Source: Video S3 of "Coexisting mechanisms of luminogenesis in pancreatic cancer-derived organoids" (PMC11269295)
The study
The authors grow branched organoids from primary mouse pancreatic ductal adenocarcinoma cells (Ptf1a-Cre/+; Kras-G12D/+) seeded as dilute single cells in collagen I gel, and use long-term live imaging, stains and drugs to study how hollow spaces (lumens) arise in initially solid branches.

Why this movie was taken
It is one of several long bright-field recordings of whole organoids at days 10-13 of culture, the period in which the authors study lumens. No drug is mentioned for this movie. There is no fluorescent marker: grey levels show only transmitted light. Each frame is a minimum intensity projection of a bright-field z-stack, so the darkest value across depth is kept, objects at different depths overlap, and the inside of a cavity can look darker than it is. Single panel, drift-corrected, so black borders are an artefact of image shifting. One frame every 80 min 59 s, 48 frames, about 63.4 h; clock (hh:mm:ss) at top left. Scale bar 500 µm.

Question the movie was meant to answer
Do the core and branches of the organoid change in shape, size and translucency over these days, and if so where, when and how fast?

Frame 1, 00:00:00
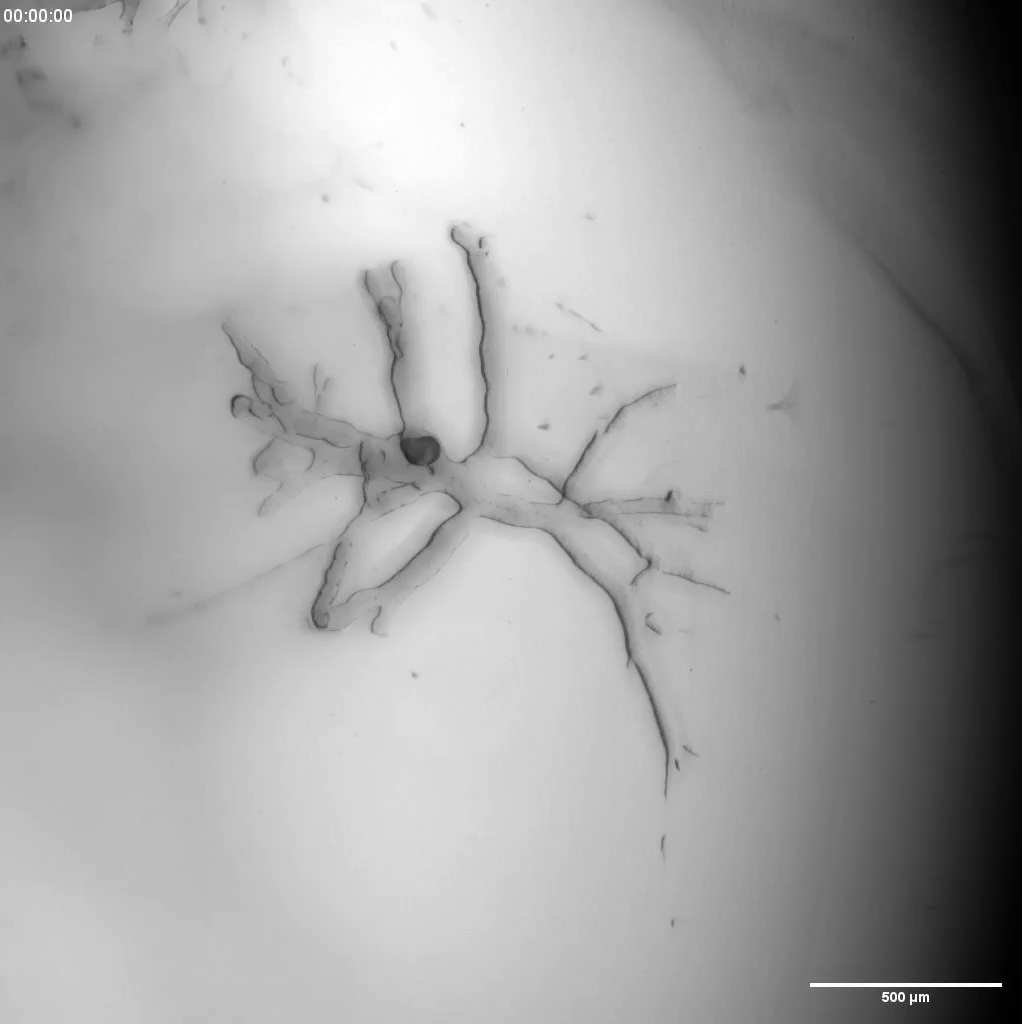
This organoid is a multicellular epithelial tree, grown from primary Kras-mutant pancreatic cancer cells seeded singly in collagen I; other work suggests that such a tree can be clonal. Its cells adhere to one another, proliferate and pull on the collagen, and branches invade outward by collective migration. In other epithelia, polarised cells then open lumens by secreting ions and drawing in water, sometimes helped by cell rearrangement or death. The recording tests whether, around days 10-13, the initially solid core and branches widen and clear as cavities form, and where this begins.

At the start, the organoid is already extensively branched, about 1.3-1.5 mm across. Broad branches, roughly 60-100 µm wide, leave the core on one side, while much thinner ones taper into the gel on the other, the longest reaching several hundred micrometres. The thin tapered ends suggest invading strands only a few cells wide, and the small separate bodies beyond the longest one are probably single cells or debris. Some thick branches look paler between dark edges, but in a minimum projection this cannot distinguish a lumen from a translucent solid cord. No cavity is unmistakable yet. The dense rounded body on the core, about 100 µm wide, could be compacted or dying cells; its identity is unresolved.

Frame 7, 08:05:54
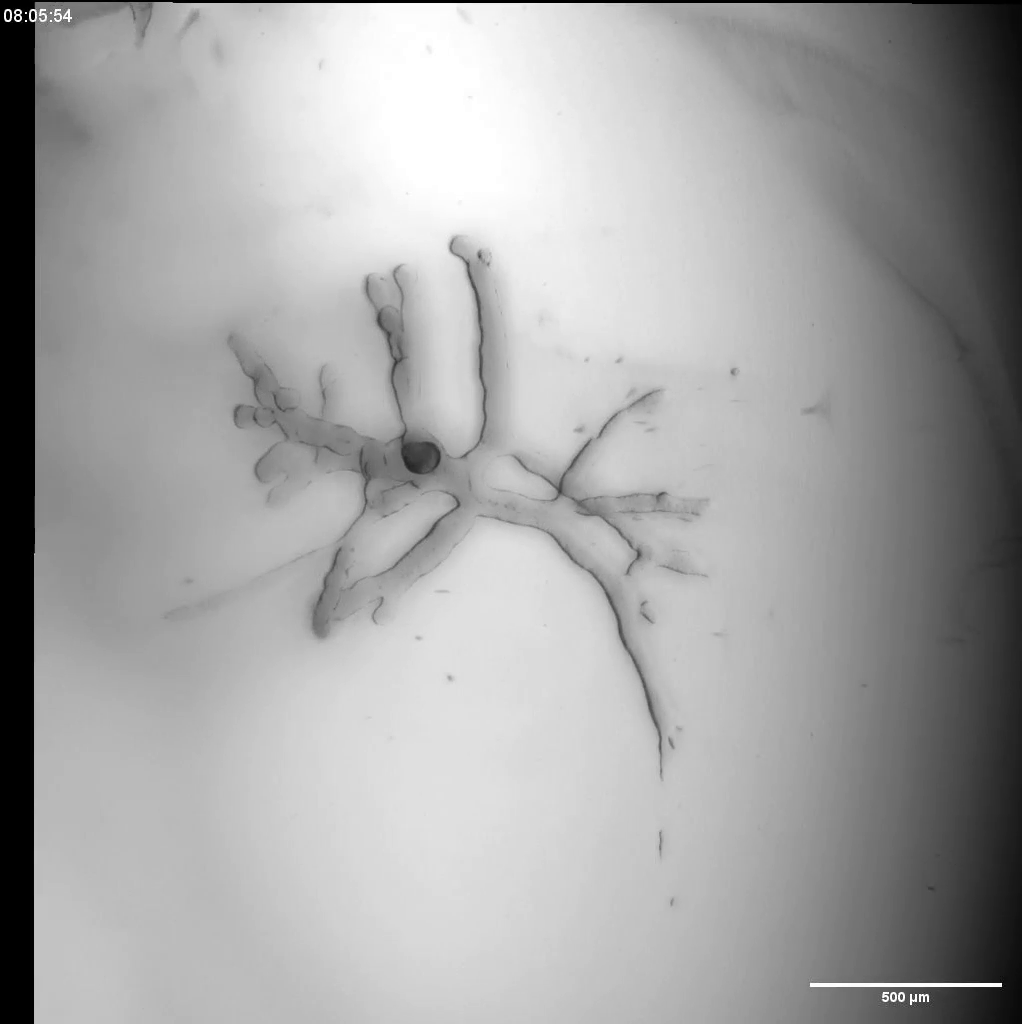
The organoid is pulling in and starting to thicken rather than invading farther. Relative to the core, the longest strand shortens by about 45 µm over eight hours, other thin strands retract too, and the farthest separate body beyond the longest strand moves inward by about 50 µm, although the nearer one hardly moves. This fits cells contracting actomyosin and hauling in attached collagen. In earlier work on this organoid type, branches after day 9 stop elongating, widen and contract the surrounding matrix [PMC9445099]. A tilt or slide of the gel could mimic part of the movement, since other debris moves independently.

The widening is already measurable: the lower trunk goes from about 68 to 76 µm, the central trunk from about 70 to 75 µm, and the side branch next to the upper thin strand from about 35 to 47 µm. Cells gathered from shortening strands, and proliferation, could both supply this thickness. The broad branches keep most of their length while ragged ends and side bumps become smoother and rounder, forming bulbs about 50-60 µm wide; their leading cells are probably giving up invasive shapes and packing into end buds. None of this shows a lumen, and the tissue does not clear. The dense body persists, more rounded, still unidentified.

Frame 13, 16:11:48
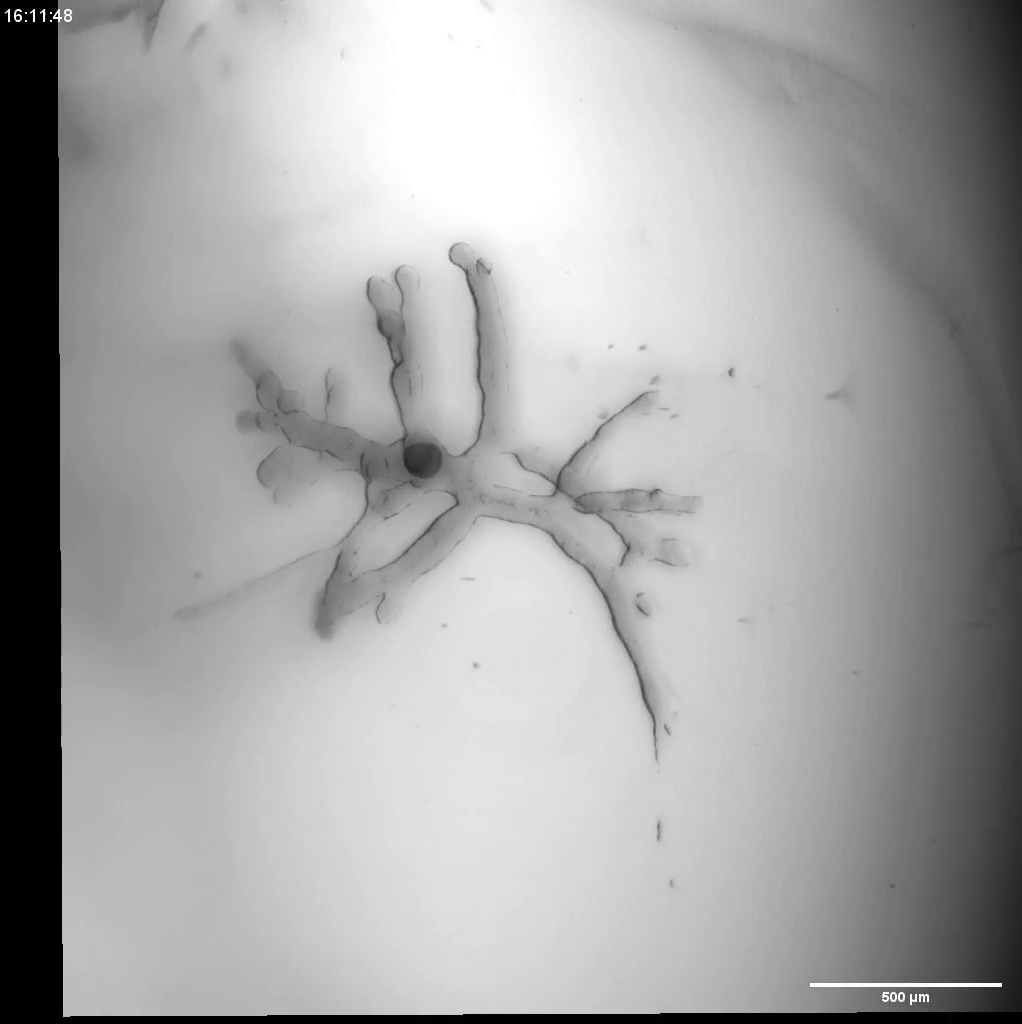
The organoid keeps contracting, now visibly from every side, and its branches keep thickening. Relative to the core, the longest strand shortens by about 40 µm, and the two separate bodies beyond it move inward by about 30 and 45 µm. The faint branch on the opposite side also draws in, and the broad-branch ends by roughly 5-20 µm. Convergence from all sides weakens the tilt or sliding explanation. It favours sustained actomyosin pulling on connected collagen, though some tips may also be releasing their grip.

The central trunk widens from about 75 to 83 µm, the lower trunk from 76 to 82 µm, and the side branch next to the upper thin strand from 47 to 56 µm, while the tissue becomes slightly darker, as thicker solid tissue would. Thickening without clearing suggests cells are piling up in the branches before any cavity opens. Tip rounding now reaches the formerly thin side: one ragged side strand draws back into a blunt, paddle-like end, and a hooked side shoot fills out toward a smooth bud about 40 µm wide. Cells there are probably losing leader-like shapes and strengthening cohesion. Lumen opening remains unproven.

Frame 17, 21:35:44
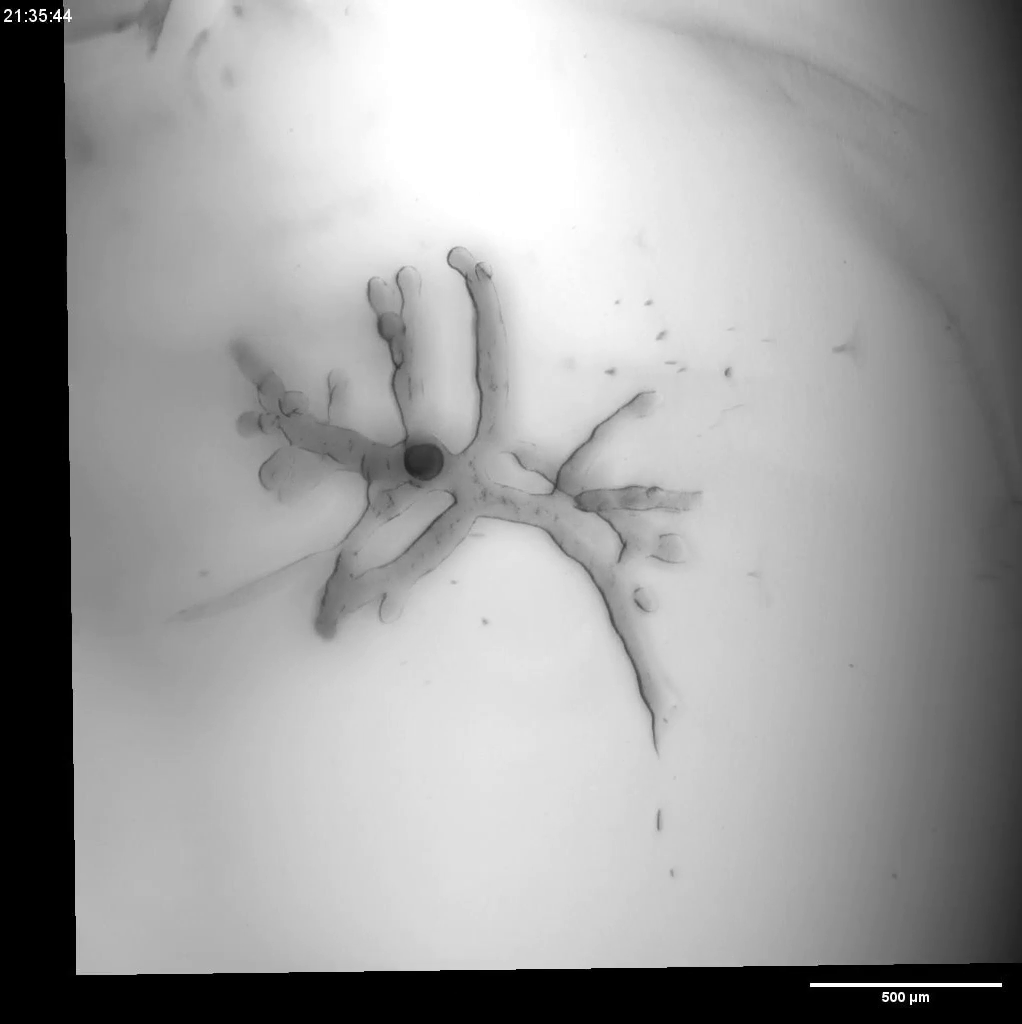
Inward pulling becomes uneven and thickening slows, while end-bud remodelling continues. Relative to the core, the longest strand shortens by about 20 µm in 5.4 h, and the separate bodies beyond it still follow inward by about 23-27 µm, so tension in the connected collagen probably persists. The broad branches barely shorten. The faint branch opposite stops retracting, and its blunt end tapers and reaches outward slightly. Its cells may be protruding again, though its tip lies out of focus and this change appears only in the last frame.

The trunks widen by only a few micrometres: the one toward the opposite branches reaches about 76 µm and the lower trunk about 85 µm. Compared with the start, the measured branches are roughly 15-25% wider, and the side branch next to the upper thin strand, now about 60 µm wide, has thickened most. Short dark flecks appear inside the core and trunks. They could be early internal boundaries or dying cells; in this organoid type, internal fault lines precede microlumens [PMC9445099]. The hooked bud looks larger, roughly 40 to 55 µm, but focus could contribute. Nothing clears yet, so no lumen is established.

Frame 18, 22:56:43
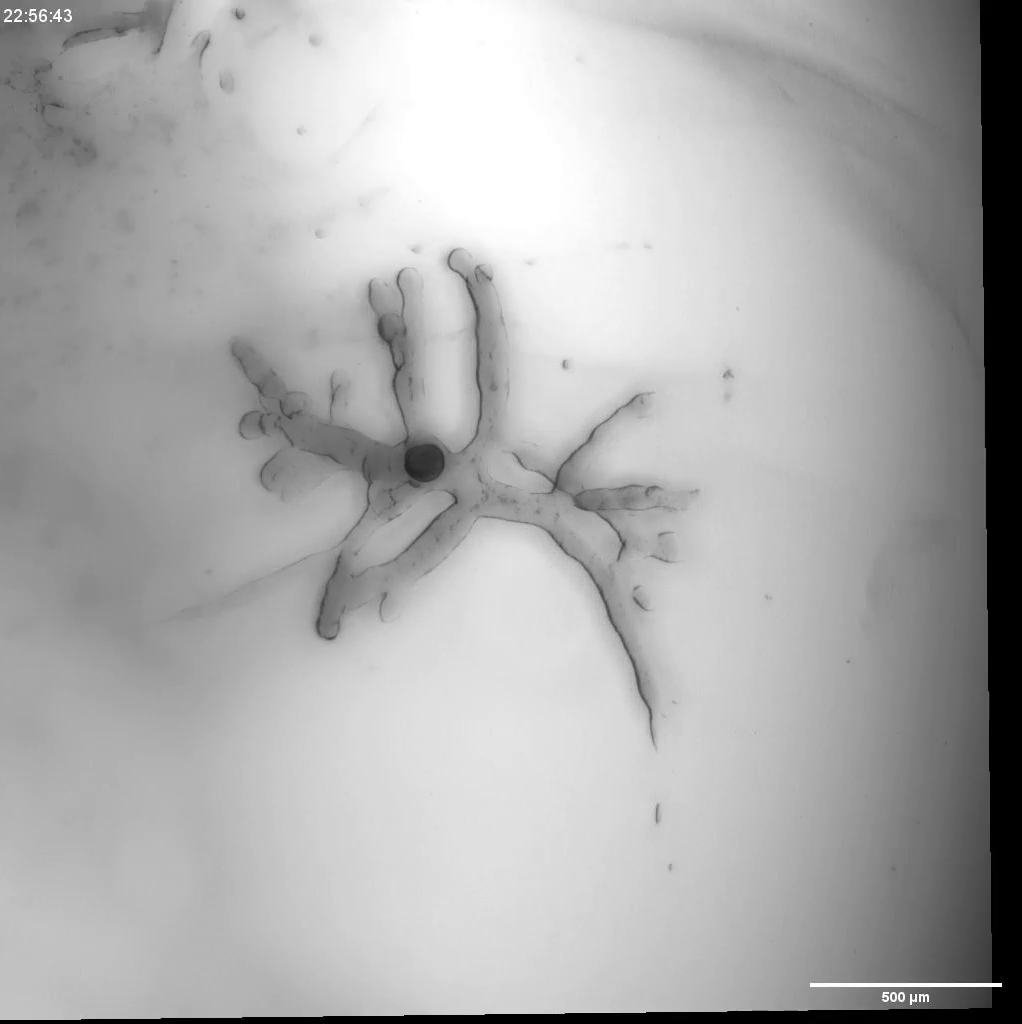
The organoid's architecture barely changes in these 81 minutes, and the apparent sharpening is mostly optical: focus and field position shifted, so deeper ends come into view while other outlines fade. The lower branch end, previously a dark blur, now resolves as a smooth, rounded cap at the same place. Its cells were probably already packed into an end bud, so this is not newly formed here, and its dark rim does not establish a lumen.

The longest strand and the bodies beyond it lie roughly 13-18 µm nearer the core. That is about three times the previous step per frame and coincides with the refocus, so much of it is probably optical rather than a burst of traction. The faint branch keeps its tapered end, with no convincing further advance. Trunk widths change by no more than 2 µm, and neither core nor trunks convincingly clear.

The hooked bud's far edge fades in the new focal plane and the pale bud near it looks open, so the true size of these buds cannot be judged across this step.

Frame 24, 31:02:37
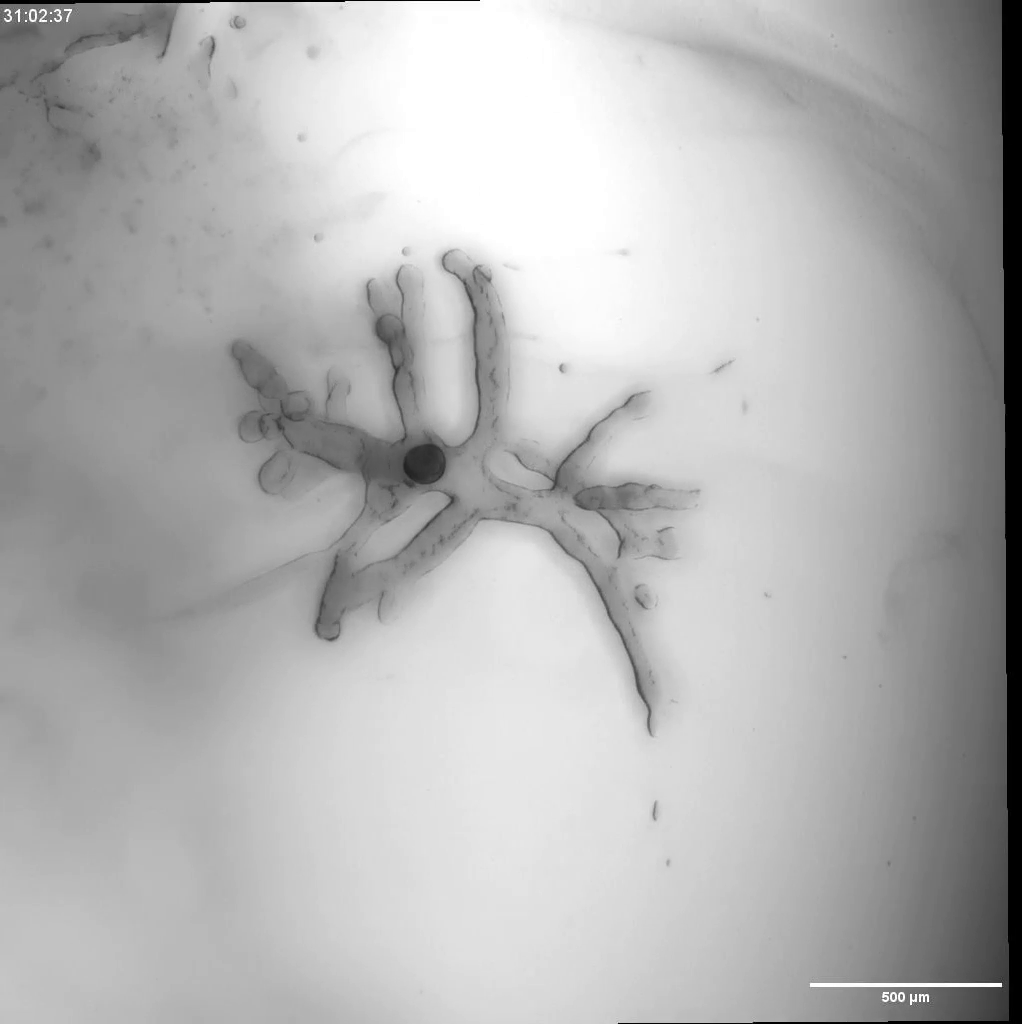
The organoid's long-range pulling fades and its core begins to open up. The longest strand still retracts on its own: its tip moves about 35 µm toward the core over eight hours and changes from a needle point to a short blunt hook, but the bodies beyond it follow by only about 5-10 µm. Its leading cells are probably loosening their grip and withdrawing protrusions, rather than hauling collagen.

The trunk toward the opposite branches widens from about 78 to 102 µm, the segment below the beaded branch's dark bulb from about 39 to 50 µm, and the central and lower trunks by about 7 µm each. The centre of the core, which had not cleared before, now transmits more light, from about 65% to 71% of the gel beside it. Scattered flecks line up into dashed dark lines along several trunks during the last few hours. In this organoid type, fault lines like these mark where microlumens nucleate, swell and fuse [PMC9445099], so these are probably the first cavities opening along the middle of the branches, although fluid itself is not visible. Buds look rounder and better outlined.

Two bodies outside the upper thin strand act like living, motile cells. One stretches early into a spindle about 55-60 µm long, later looking segmented, perhaps two cells in line; its neighbour moves tens of micrometres away.

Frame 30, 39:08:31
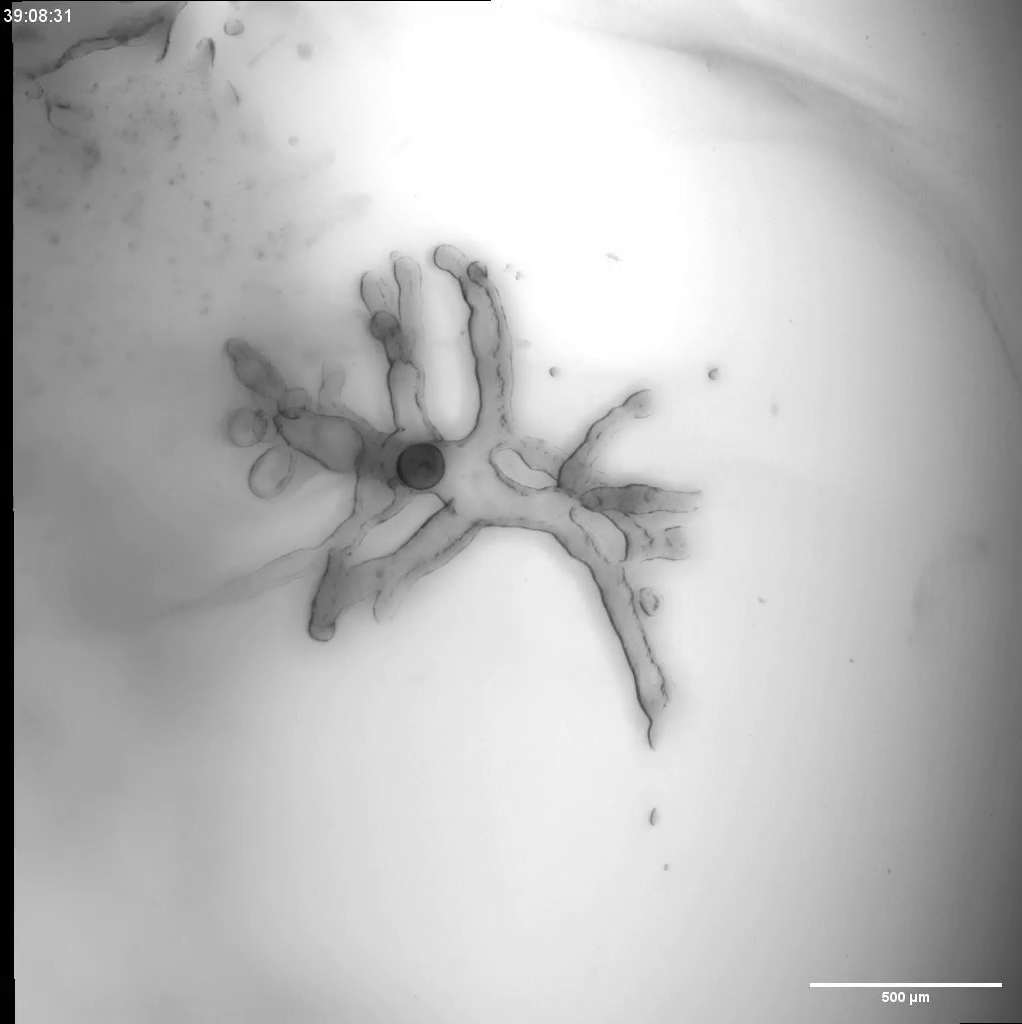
The organoid switches from pulling in to swelling, and its branches visibly hollow. The dashed internal lines join into continuous inner borders and move away from the opposite wall: the clear space between them widens from about 39 to 57 µm in the uppermost broad branch and from 44 to 64 µm in the lower trunk. The core clears further, to about 80% of the brightness of the gel. The trunk opposite becomes an oval, paler chamber, widening from about 102 to 134 µm, and the distal longest strand broadens to about 65-70 µm. Many sites clear and widen together in one stable focal plane, so fluid filling young lumens is the likeliest cause; proliferation and rearrangement could contribute.

The dense body on the core grows from about 115 to 125 µm and pales slightly late on, keeping a dark rim. It may be an inflating, cyst-like bud whose dark contents include dead cells; their identity is not shown.

From about 34 h the longest strand reverses. Its tip advances about 35 µm, and the bodies beyond it move outward by only about 15 µm, so swelling probably pushes the gel while the hook also straightens. The spindle-shaped pair or cell outside the upper thin strand rounds up midway; detachment, division and death remain possible.

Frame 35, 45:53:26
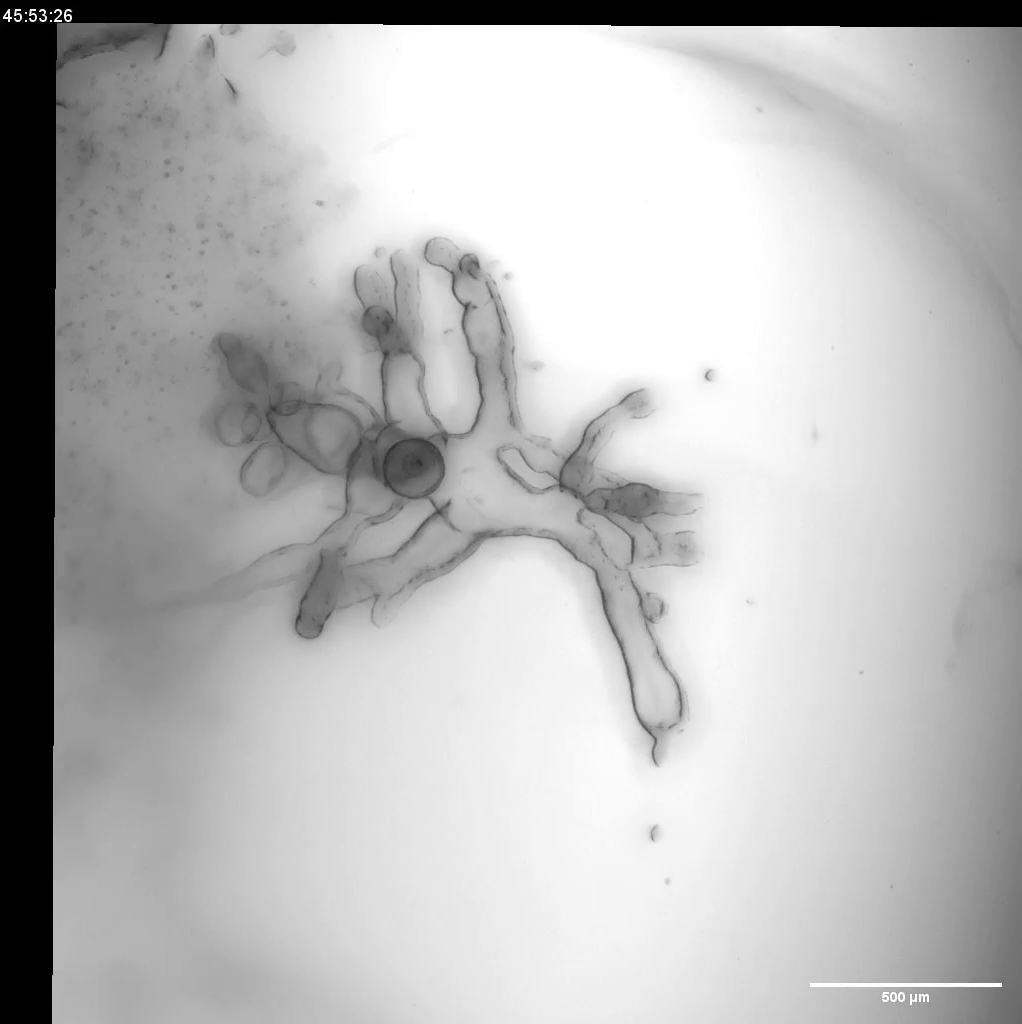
The organoid is now inflating at many sites, and fluid-filled lumens become the best explanation. The distal longest strand swells fastest, from about 65-70 to 120 µm, into a smooth, pale bulb. The dense body grows from about 125 to 160-170 µm and pales further; if it is spherical, its volume at least doubles in 6.7 h, probably too fast for proliferation alone. Ion-driven water influx is the probable motor: in this organoid type, forskolin, which drives chloride and water secretion, forces early lumen swelling [PMC9445099]. Cells flatten into thinner walls as the inner borders move outward.

The segment below the beaded branch's bulb widens from about 65 to 100 µm, the central trunk from about 105 to 135 µm, and the opposite chamber gains a clear, rounded inner outline. Small loose bodies appear within the cleared core and change place between frames, perhaps shed cells in the cavity, although they could lie at another depth.

Inflation is uneven. The side branch next to the upper thin strand swells into an oval that darkens instead of clearing, so it may be filled with cells or debris. The longest strand keeps a narrow terminal nub, perhaps still solid. Nub and outlying bodies move outward together by about 40 µm, suggesting displaced gel rather than renewed invasion.

